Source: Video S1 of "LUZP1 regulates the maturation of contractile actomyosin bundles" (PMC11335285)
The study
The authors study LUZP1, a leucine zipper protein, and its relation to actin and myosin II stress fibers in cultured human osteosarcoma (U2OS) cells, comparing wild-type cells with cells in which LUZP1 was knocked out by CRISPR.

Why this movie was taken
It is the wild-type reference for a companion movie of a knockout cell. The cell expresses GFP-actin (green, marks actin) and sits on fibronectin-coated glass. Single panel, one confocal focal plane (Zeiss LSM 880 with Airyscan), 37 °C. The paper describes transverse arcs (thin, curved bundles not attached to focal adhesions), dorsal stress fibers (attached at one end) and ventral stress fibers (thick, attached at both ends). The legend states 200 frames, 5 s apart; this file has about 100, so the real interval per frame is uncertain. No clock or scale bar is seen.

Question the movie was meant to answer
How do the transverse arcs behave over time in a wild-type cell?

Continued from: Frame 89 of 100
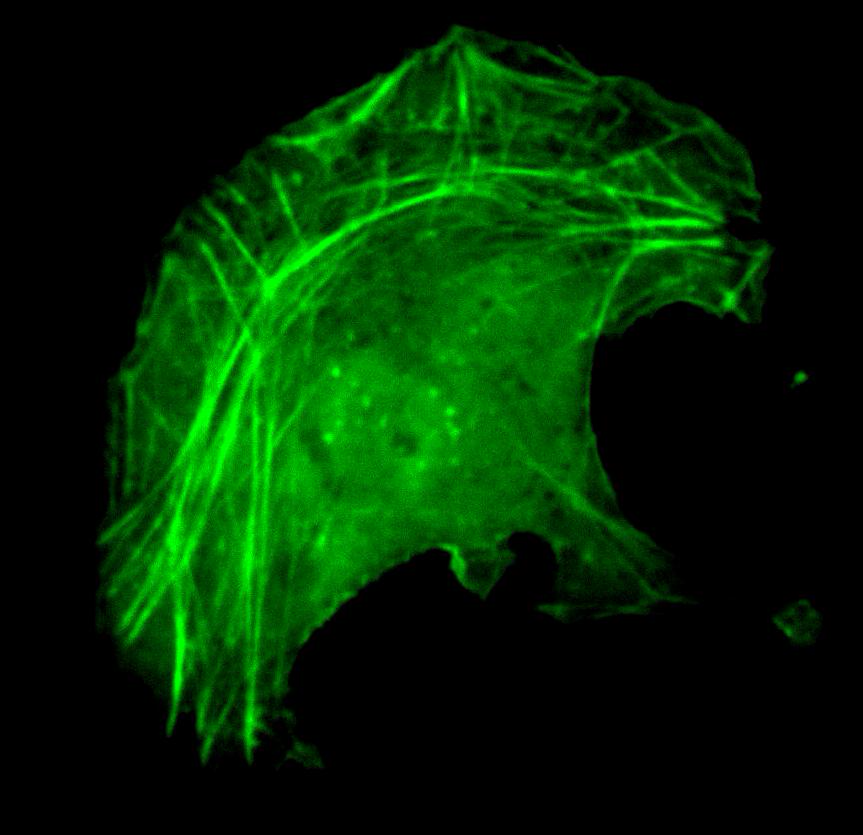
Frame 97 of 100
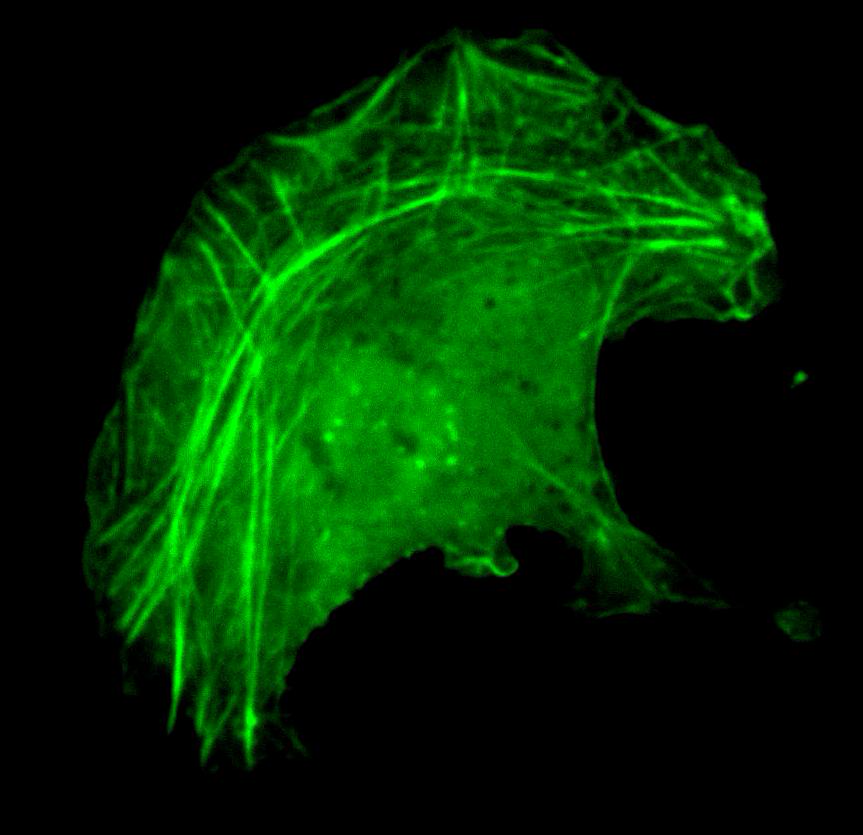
The arc system keeps flowing inward while the lateral corner goes through a fast cycle of edge actin. Near the long dorsal fiber, the outer arc and older bundle both move about half a bundle width toward the cell centre and stay separate, and the flank junction shifts by a similar amount. Dorsal tips keep nearly the same places, so contraction still pulls arcs away from fixed anchors.

At the corner, the two sheets meet and close the notch over the fiber tips. Their rims then thicken into a GFP-actin-rich ruffle, most strongly on the front side, as expected if the sheet stalls and folds. This actin fades along the edge while a dense knot forms at the corner, then loosens into a mesh, probably by local disassembly and rearward collapse. The thick fiber ends beneath do not follow, so the ruffle seems mechanically separate from them.

A thin sheet spreads at the outer flank. The tail extends a fine actin spike toward the tip, but a gap remains, so rupture still fits. The small sheet beside the tail curls into a ruffle.

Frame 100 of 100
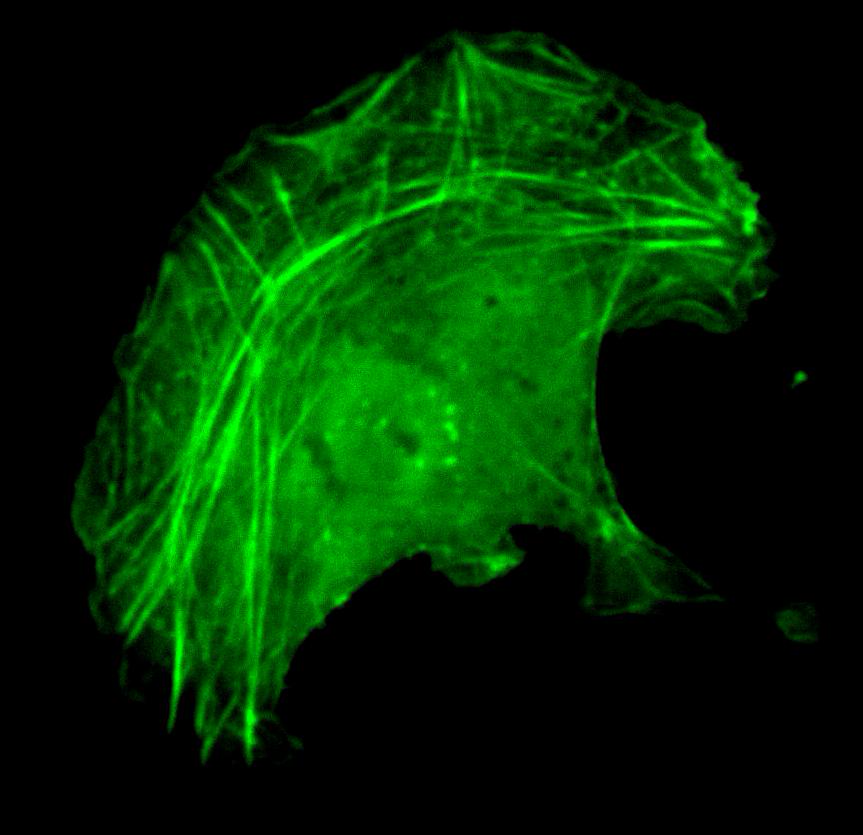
The arc system ends the movie still moving slightly inward, with the outer arc and older bundle separate near the long dorsal fiber. Over the whole movie, this probably wild-type cell's older bundle moved five to six bundle widths toward the cell centre while the short dorsal tips stayed nearly fixed. Strands merged locally along the front shoulder and at the flank junction, and a new arc flowed in from the lamella without joining the older bundle. That fits myosin II pulling on a crosslinked network held by firm anchors, though neither myosin nor adhesions are labelled.

The lateral corner's edge actin still turns over quickly. On its front side, GFP-actin gathers into a dense continuous rim, then breaks into a jagged, patchy band as the margin draws in, as expected if a ruffle folds back and disassembles. The concave-side mesh disperses while the sheet spreads slightly and a curved bundle becomes clearer inside it. The thick fiber ends stay put.

At the outer flank, one sheet advances and a second, smaller one appears nearer the front. The curled ruffle beside the tail flattens into a sheet, and the tail remains separated from its tip.

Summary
This probably wild-type U2OS cell keeps its transverse arcs flowing inward while a faster edge spreads, folds and collapses. In other work on these cells, myosin II pulls arcs against dorsal fibers anchored at adhesions, and arcs fuse as they flow [PMC4714978]. Here, the older main bundle moved five to six bundle widths toward the cell centre near the long dorsal fiber, while short dorsal tips stayed nearly fixed. Strands along the front shoulder merged into one dense bundle by frames 32–43, and an outer strand merged with the inner bundle at the flank junction by 43. A new arc flowed in from the lamella, became dense by frame 51 and followed the older bundle without fully joining it by frame 100.

Thick fiber ends barely moved while sheets repeatedly collapsed around them, so edge and bundle turnover seem largely uncoupled. The rear margin withdrew, and the tail rejoined its still-adherent-looking tip by frame 79–81, then broke away by 85. The movie spans about 16 minutes if file frames are 10 s apart, or 8 if 5 s.

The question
The arcs flow toward the cell centre from the start, past dorsal anchors that stay put. Flow is steady over frames 1–51, slow over 51–81 with a near pause at 61–70, and faster again over 81–100. It is largest at the front and smaller at the flank, so the arcs swing inward unevenly. Flow brings local fusion: loose strands close into one bundle by frames 32–43, and the gap between outer and inner flank bundles narrows throughout.

The movie answers the question well for one cell. It shows a new arc leaving the lamella and maturing, but not its full path to a ventral fiber. The uncertain interval and missing scale prevent an absolute speed, a possible late focus change can mimic loosening or reveal fine strands, and one likely wild-type cell cannot show LUZP1's role.

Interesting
1. Thin, long fibers beside the retracting rear largely disappear between frames 1 and 81, while thick flank fibers persist. Weakly loaded fibers may disassemble, or their adhesions may release. Loss is fairly certain, though some may have left focus; the cause is a guess. Z-stacks with paxillin and myosin light chain markers, plus laser cutting, would test this.

2. An oblique fiber appears inside the corner's concave margin at about frames 56–61 and becomes a strong bundle joining the thick corner fibers by 70. It lies well inside the former edge, so it is probably built or strengthened in place, not recycled from the margin. Its appearance is clear; its origin is a guess. Photoactivatable actin with a paxillin marker would show where its actin and anchors come from.

3. A curved bundle behind the front rim, visible from frame 1, moves inward about two bundle widths by frame 50, then stalls and broadens into a branched patch while deeper arcs flow on. Adhesions at its ends may pin it, or it may lack myosin II. The stall is clear; the reason is unknown. Imaging vinculin and myosin II, then cutting one end, would separate these.

